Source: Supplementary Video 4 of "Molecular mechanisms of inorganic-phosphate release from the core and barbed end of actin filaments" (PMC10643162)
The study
The authors ask how actin filaments release inorganic phosphate after ATP hydrolysis, combining cryo-EM, simulations and experiments with purified actin, including variants linked to human disease.

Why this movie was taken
It compares single filaments of two purified recombinant human β-actins, wild-type (top) and the N111S variant (bottom). There are no cells. Filaments are grown from spectrin-actin seeds fixed to the glass of a microfluidic chamber, under a flow of about 2.5 µM profilin-actin. After about 3–5 min the flow is switched to buffer without actin. Filaments are made visible by 50 nM Alexa-Fluor-488-Lifeact, imaged by TIRF and shown dark on a light background. Images were taken every 5 s; the printed clock is in seconds, and both series are aligned to the buffer switch. Scale bar 10 µm. A title card comes first. The bottom half is blank in the last frame; the paper does not say why.

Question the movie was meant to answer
How does filament length change over time before and after the buffer switch, and does it differ between the two actins?

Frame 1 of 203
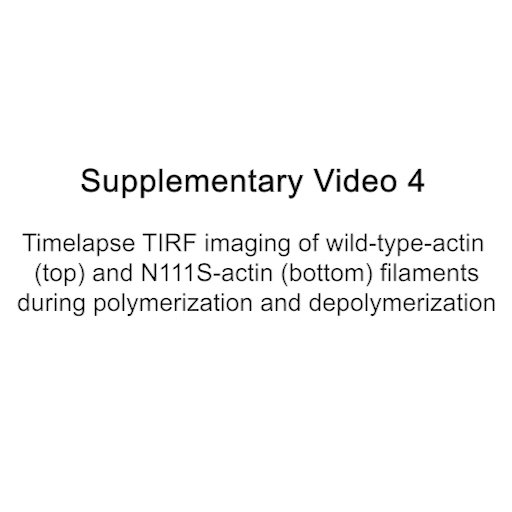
The system is purified β-actin assembling into single filaments outside any cell. Each filament should be held by its spectrin-actin seed, which blocks the pointed end, so subunits join or leave at the free barbed end, trailing downstream in the flow. Profilin-actin feeds that end while suppressing new nucleation, and Lifeact binds along the polymer, making filament length readable.

From other work, subunits join carrying ATP and hydrolyse it within seconds, but the phosphate lingers inside the filament core for minutes. ADP-Pi subunits leave the barbed end slowly and ADP subunits several times faster. Once actin is withdrawn, the rate of shortening therefore reports how much phosphate remains: a wild-type filament should shorten slowly at first, then faster as its subunits lose phosphate. Asn111 helps close the molecular gate, with Arg177, through which phosphate is thought to escape. If N111S loosens that gate, its filaments would probably already be ADP-rich at the switch and shorten quickly from the start. Faster subunit loss for some other reason could look similar, so the change in rate over time matters as well as the speed.

Only the title card is present, so no filament, growth or difference between the actins can yet be judged.

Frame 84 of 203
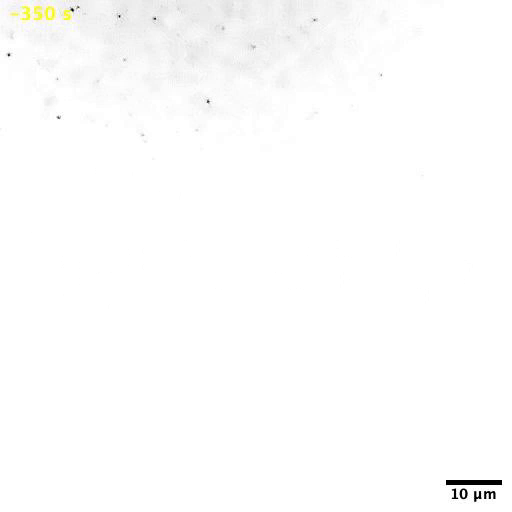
Wild-type actin has not yet built any resolvable filaments. At −350 s its half holds only scattered puncta, with no lines trailing downstream. This fits the timing, because a growth phase of 3–5 min before the switch would begin only at about −300 to −180 s, so profilin-actin has probably not reached the seeds, or has only just arrived.

The puncta may be seeds or very short filaments carrying Lifeact, but small aggregates stuck to the glass would look the same; only those that later extend can be called seeds. In a similar assay barbed ends added about 7 subunits per second per µM of profilin-actin, and 10 per µM of actin alone (PMC3181223). At 2.5 µM that predicts roughly 17–25 subunits per second, or 0.05–0.07 µm/s, so a growing filament should become a visible line within tens of seconds.

The N111S half shows no clear signal. Since the series are aligned at the switch, its recording may simply start later, so this says nothing about whether the variant polymerises.

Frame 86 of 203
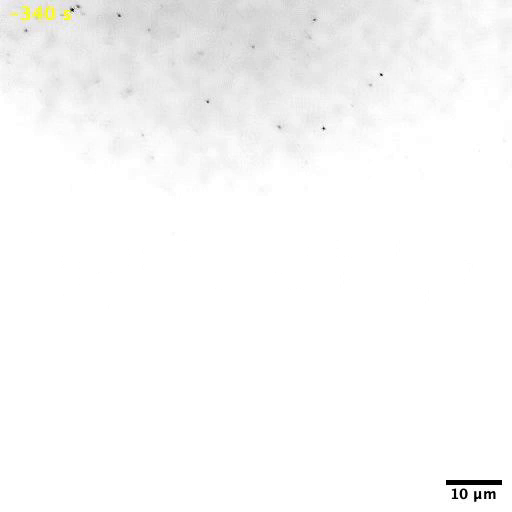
Wild-type actin still shows no measurable polymerisation: between −350 and −340 s no punctum extends into a line. That is weak evidence on its own, because 10 s of growth at the expected rate would add only about 0.6 µm, little more than the optical blur.

The puncta now separate into two kinds. Several stay in place in all three images, as fixed seeds or firmly stuck aggregates would. Others appear or vanish within 5 s, too quickly for a seed-anchored filament to grow or disassemble, so they are probably particles passing in the flow or touching the glass briefly.

The diffuse signal around them rises modestly at each step. Free Lifeact, possibly with actin monomers it also binds, may be arriving as the growth solution fills the chamber, but a focus or illumination drift would look similar. A continued rise followed by filaments would favour arrival. The N111S half remains without clear signal.

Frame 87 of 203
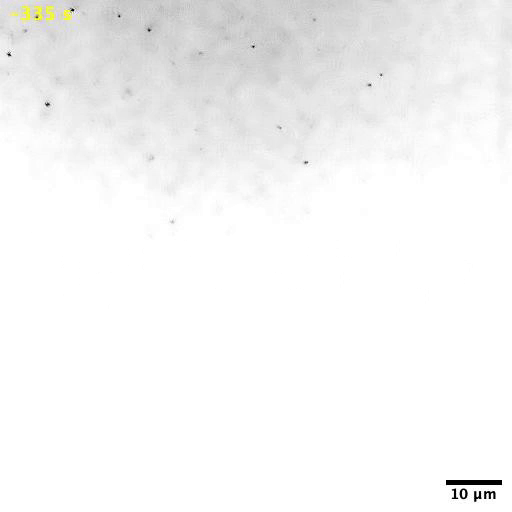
Wild-type actin is still at the stage before visible elongation: by −335 s no punctum has drawn out into a line. Five seconds of growth would add only about 0.3 µm, near the optical limit, so seeds that had just begun elongating could not yet be told from idle ones.

Most of the weaker puncta hold their positions, as surface-anchored seeds or stuck aggregates would. Two strong ones are gone, and they are different cases. One was present in a single image, as a particle passing or touching down briefly would be. The other had sat at the same spot from −380 to −340 s, so it had been stuck to the glass and probably let go or bleached; holding position for tens of seconds does not by itself make a punctum a seed. Several new ones also appear, and a site barely detectable at −340 s is now strong at the same spot, so some apparent arrivals may be fixed objects that gain label or rise above the display threshold.

The diffuse signal rises again and spreads farther across the wild-type half. This fits labelled solution still filling the chamber, but without filaments it does not exclude a focus or illumination change. The N111S half remains uninformative.

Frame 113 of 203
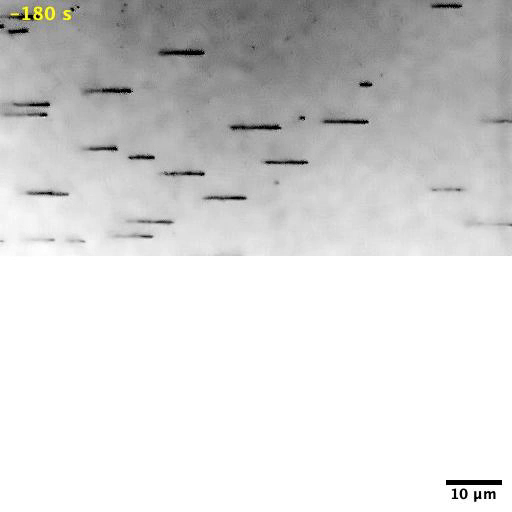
Wild-type actin is now polymerising steadily. By −310 s many puncta have become short rods, and by −180 s most are filaments about 7–9 µm long. Each keeps one end fixed while the other advances in one shared direction, as expected for seed-held filaments growing at free barbed ends in the flow. Long filaments gain roughly 0.055 µm/s, or about 20 subunits per second, without obvious slowing, so profilin-actin supply appears constant.

Growth probably began near −330 s, slightly earlier than I estimated. Several puncta at −335 s sit exactly where filaments are now anchored, so those were seeds. The rising diffuse signal followed by growth also favours arrival of labelled solution.

Not every end keeps growing. Four filaments grow normally at first and then stop, at about 2.3, 3.8, 4.5 and 5.5 µm, the longest of them only near −215 s; their barbed ends are perhaps capped, damaged or stuck to the glass. Some puncta never extend. Within growing filaments, subunits near the seed are oldest and have probably lost the most phosphate, though length cannot show this yet. The N111S half remains blank.

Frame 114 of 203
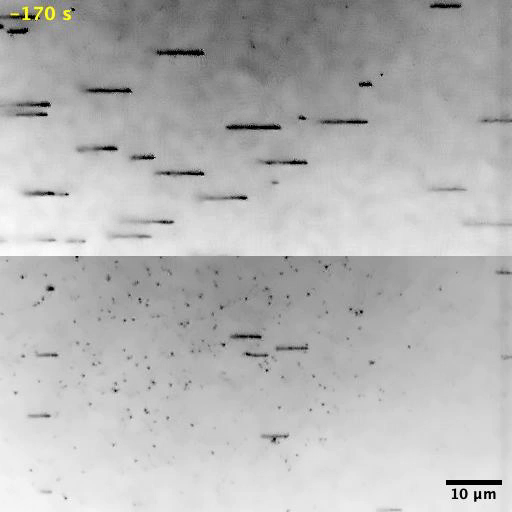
N111S actin is clearly competent to polymerise: in its first image, at −170 s, it already has several filaments about 4–6 µm long, aligned along the same flow axis as the wild type. Growth must therefore have begun before this recording opened, confirming that the earlier blank half was missing data. At the wild-type rate these lengths would take roughly 70–110 s to build, but one image cannot give the variant's rate, and its shorter filaments may only reflect a later start. The many N111S puncta could be non-elongating seeds, aggregates or passing particles; none can be assigned yet.

Wild-type filaments keep elongating, with several free ends advancing about 0.5–0.7 µm in 10 s, consistent with the earlier 0.055 µm/s. One wild-type seed is only now starting: a punctum that appeared near −185 s strengthens here, some 150 s after its neighbours, so seeds do not all fire when profilin-actin arrives. Other ends look more extended but faint, probably because they fluctuate away from the glass and out of the TIRF field, so their apparent gains are unreliable. The four stalled filaments remain essentially unchanged, supporting a lasting block rather than a brief pause.

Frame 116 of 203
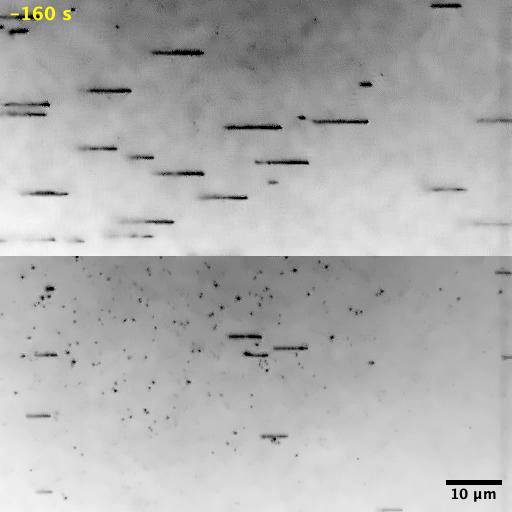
N111S actin is now seen elongating at its free barbed ends: several filaments gain about 0.3–0.5 µm in 10 s, advancing in the same direction as the wild type while their anchored ends stay put. That is roughly 0.03–0.05 µm/s, overlapping the wild-type rate given the optical blur, so the variant shows no clear defect in adding profilin-actin. At this pace its 4–6 µm filaments would have started roughly 1.5–3 min earlier, so a later start could explain their shorter length. A few N111S filaments about 4–4.5 µm long barely lengthen, but 10 s is too short to call them blocked.

The diffuse signal across the N111S half rises over these images, much as it did across the wild type while that growth began. Labelled solution may still be coming to its full concentration here, although focus or illumination could do the same. Many N111S puncta appear or vanish within 5 s and none has yet extended measurably, so most are probably passing particles; the few fixed ones could be seeds just starting, idle seeds or aggregates.

Wild-type growth continues, and its stalled filaments remain stalled. Similar growth does not reveal phosphate content, which should matter once actin is withdrawn.

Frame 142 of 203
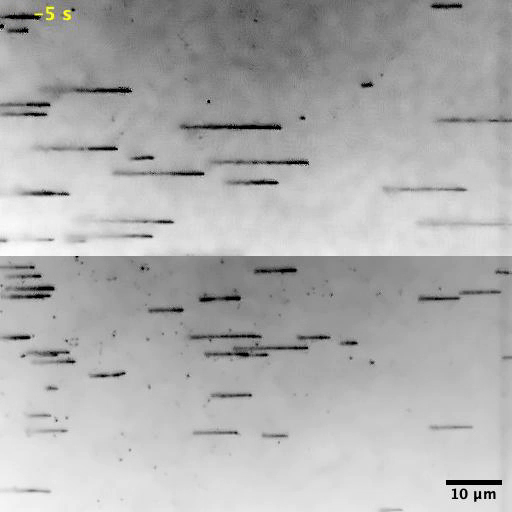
Both actins keep polymerising up to the buffer switch. Followed individually over 155 s, long wild-type filaments gain about 8 µm (0.05 µm/s, roughly 18–20 subunits per second). Unblocked N111S filaments gain about 7 µm (0.045 µm/s, about 17 per second), so subunit addition differs little.

Most N111S filaments, now about 6–8 µm long, began around −165 to −135 s, several at existing puncta. This corrects my earlier reading: some apparently idle sites were seeds, and the longer filaments present then were an early minority. The late start should not bias what follows. Because both actins grow to the switch at similar rates, subunits at the same distance from a free barbed end are about equally old; the extra age of wild-type filaments lies near their seeds. Rapid N111S shortening after the switch could not be blamed on longer ageing.

The four stalled wild-type filaments and the short N111S ones remain stalled, supporting blocked ends. Three long wild-type filaments, about 10, 12 and 17 µm, each vanish between one image and the next, far too fast for barbed-end loss, so they probably detached or broke. The longest goes between −15 and −10 s, while the diffuse wild-type signal briefly dips, perhaps a flow disturbance. A hooked N111S filament, perhaps snagged on glass, also disappears. Such whole losses must be excluded from depolymerisation rates.

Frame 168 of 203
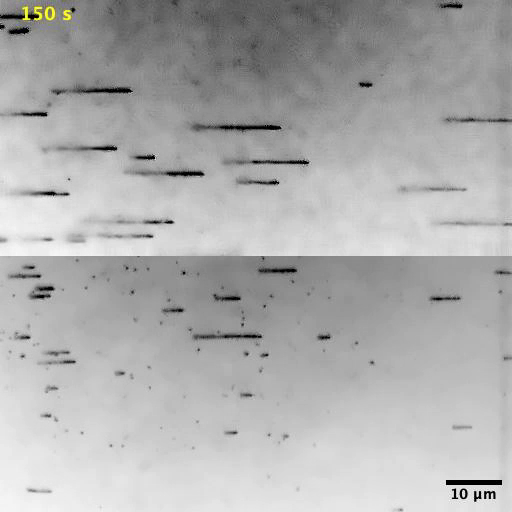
With actin withdrawn, free barbed ends of both actins now lose subunits while the seeded ends hold. N111S loses them faster. Measurable wild-type filaments shorten by about 1.5–2.5 µm over 150 s, near 0.013 µm/s (5 subunits per second) in the first minute and only slightly faster later. Several N111S filaments lose 3.5–5 µm within about 100 s, near 0.035–0.05 µm/s (12–18 per second), already fast in the first minute.

Exposed subunits are about equally old in both actins at first, so early, rapid loss fits N111S having released its phosphate before the switch. An intrinsically faster ADP-actin off-rate remains possible.

N111S ends also arrest more. Five that were growing until the switch stop after losing 0.5 µm or less, and others halt at 40–120 s. Pauses that start at variable times are known from similar assays (PMC3181223); light-induced actin dimers are a plausible cause, and paused stretches should be excluded from rates. Three short stalled wild-type filaments stay unchanged, but the longest, held at 5.5 µm since about −215 s, starts shortening near 100 s, so its block was reversible. One long wild-type filament and about eight N111S filaments break or vanish abruptly, some leaving a stub at the seed.

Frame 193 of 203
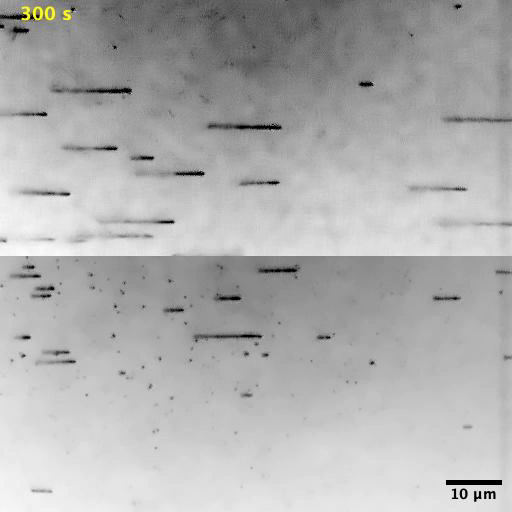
Wild-type filaments are still shedding subunits from their free barbed ends, while most surviving N111S filaments are now arrested. Moving wild-type ends retreat about 2–3.2 µm in 150 s (5–8 subunits per second, averaging about 7), modestly faster than the 5 per second of the first minute, as expected when remaining ADP-Pi subunits become ADP-actin. Pauses affect this actin too: a 14 µm filament and two more long ones hold their length, a 7 µm one stops near 175 s, and another barely moves from 190 to 290 s.

The apparent reversal in speed is survivor bias: fast N111S filaments have already shortened or vanished, leaving mainly paused or blocked ones. One paused N111S filament resumes near 175 s and loses about 2 µm at roughly 0.04–0.05 µm/s. Another slows as it nears its seed and is gone by about 280 s, and a short stalled one shortens away by 245 s.

The wild-type filament freed near 100 s gives an aged reference. It retreats steadily at 7–8 per second to under 1.5 µm, and its subunits are over 300 s old; with a phosphate half-time near 100 s (PMC3181223) most should be ADP-actin. That is still slower than early N111S, so faster ADP-N111S dissociation probably contributes alongside early phosphate release. One long wild-type filament disappears between 240 and 250 s, probably detaching.

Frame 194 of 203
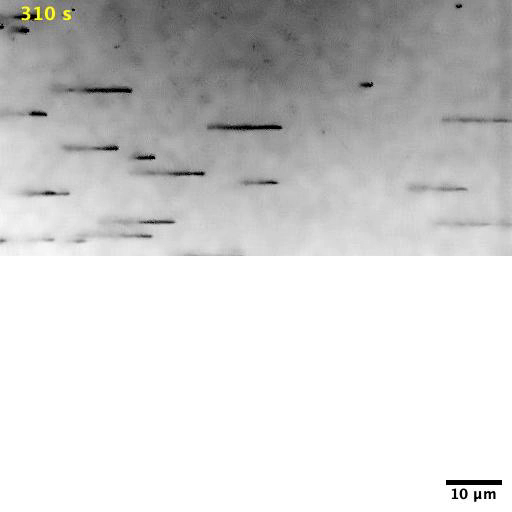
Wild-type filaments remain anchored and show no measurable net shortening over these 10 s. At their recent rate, barbed ends would lose only about 0.13–0.23 µm, within the optical blur, so this does not show that depolymerisation has stopped. Several seed-distal segments fade while one neighbour's becomes clearer. Free ends are probably moving in and out of the TIRF field, so a faint segment should not be scored as subunit loss. Three short stalled filaments persist, consistent with blocked ends; the fourth, whose block was lost earlier, is now little more than its seed.

The N111S half is now blank. Its filaments, fixed puncta and background disappear together, which depolymerisation cannot explain, so its image series has probably ended.

The variant can therefore be followed only to 300 s. Its faster early shortening, after similar growth, remains the key difference and fits early phosphate release. Length alone still cannot fully separate that from faster dissociation of ADP-N111S. The modest wild-type speed-up, to only about 7 subunits per second, argues that phosphate content is not the whole difference.

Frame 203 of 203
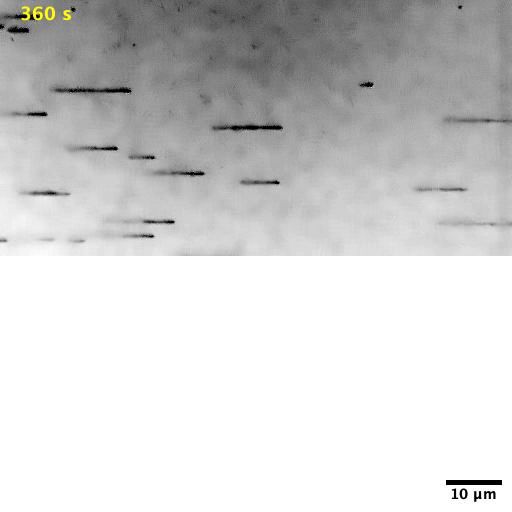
Wild-type filaments with mobile barbed ends are still losing subunits six minutes after actin was withdrawn. Three of the clearest free ends retreat about 0.8–1 µm in 50 s, or 0.015–0.018 µm/s (roughly 6–7 subunits per second). The rise from about 5 per second in the first minute to about 7 has therefore levelled off rather than continued, as expected if most ADP-Pi subunits near these ends have become ADP-actin, though single-filament errors of about 1 per second leave room for a small change. One filament that had barely moved from 190 to 290 s loses about 2 µm here, so its pause was reversible; its tip is faint, so the speed of that loss is unreliable.

The 14 µm filament, two other formerly mobile ones and three short ones do not measurably shorten, supporting persistent pauses or blocked ends. The fourth short filament is now only a spot at its seed. No scoreable wild-type filament vanishes.

With most phosphate probably gone, wild type still sheds subunits about half as fast as N111S did shortly after the switch. N111S's early speed therefore fits early phosphate release, probably combined with faster ADP-subunit dissociation. A direct phosphate-release measurement is needed to separate them.

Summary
Purified β-actin elongates from surface-fixed seeds by adding profilin-actin at free barbed ends, and sheds subunits from those ends once actin is withdrawn. From other work, subunits that still hold phosphate leave slowly and ADP subunits leave faster, so shortening speed partly reports phosphate content (PMC3181223).

Wild-type filaments began growing near −330 s. Through the last 155 s before the switch, long ones gained about 0.05 µm/s (18–20 subunits per second). N111S filaments, first recorded at −170 s, gained about 0.045 µm/s (17 per second).

After the switch at 0 s, mobile wild-type ends lost about 5 subunits per second in the first minute, rising to about 7 by 180–300 s and then levelling off. Mobile N111S ends lost 12–18 per second within the first 100 s, before many paused. Five N111S ends arrested almost at the switch. Four short wild-type filaments stalled during growth; three stayed stalled, while the fourth began to shorten near 100 s and was reduced to its seed by about 320 s. Longer filaments of both actins sometimes vanished between images, probably by detachment or breakage. The N111S recording stopped after 300 s, while wild-type filaments were still shortening at 360 s.

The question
Both actins lengthen steadily at similar rates before the switch (frames 113–142). Afterwards, mobile N111S filaments shorten two to three times faster than wild type, from early on (frames 142–168), while wild type shortens slowly for at least six minutes (frames 168–203). The movie shows this difference in length clearly, though from one field each, with few scoreable filaments, many pauses and a truncated N111S series.

It answers the underlying phosphate question only partly. Subunits near the growing ends were about equally old in both actins at the switch, so N111S's early fast loss fits phosphate release before the switch. But wild type accelerates only modestly, and its aged subunits still leave more slowly than N111S's, so faster dissociation of ADP-N111S probably contributes.

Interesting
1. N111S's early shortening is about twice wild type's late rate, when most wild-type phosphate should be gone. A wild-type filament that stopped growing near −215 s, then shortened steadily from about 100 s at 7–8 subunits per second, gives the same aged rate independently. N111S may therefore also weaken ADP-subunit contacts at the barbed end. Confidence is moderate, because the aged reference is one filament and chambers could differ. Fully aged filaments of both actins could be depolymerised side by side, with and without excess phosphate.

2. Stops are common and some are reversible. A 14 µm wild-type filament holds its length from about 120 to 360 s, and many N111S ends arrest between 0 and 120 s; but a wild-type and an N111S end restart after pausing, and one stalled filament of each actin later shortens away. Stopping and restarting are clear; the causes are not. Light-induced dimers, sticking to glass and, for filaments that stalled while growing, a cap that later leaves are all plausible. Varying light dose and surface passivation would help separate these.

3. Most N111S filaments began only around −165 to −135 s, some at puncta already present, as the diffuse signal in that chamber finished rising. One wild-type filament also started about 150 s late. The delay is fairly certain, but could reflect late solution arrival, temporarily blocked seeds or slow initiation by the variant. Alternating both actins over the same seeds, with a dye marking solution arrival, would test this.

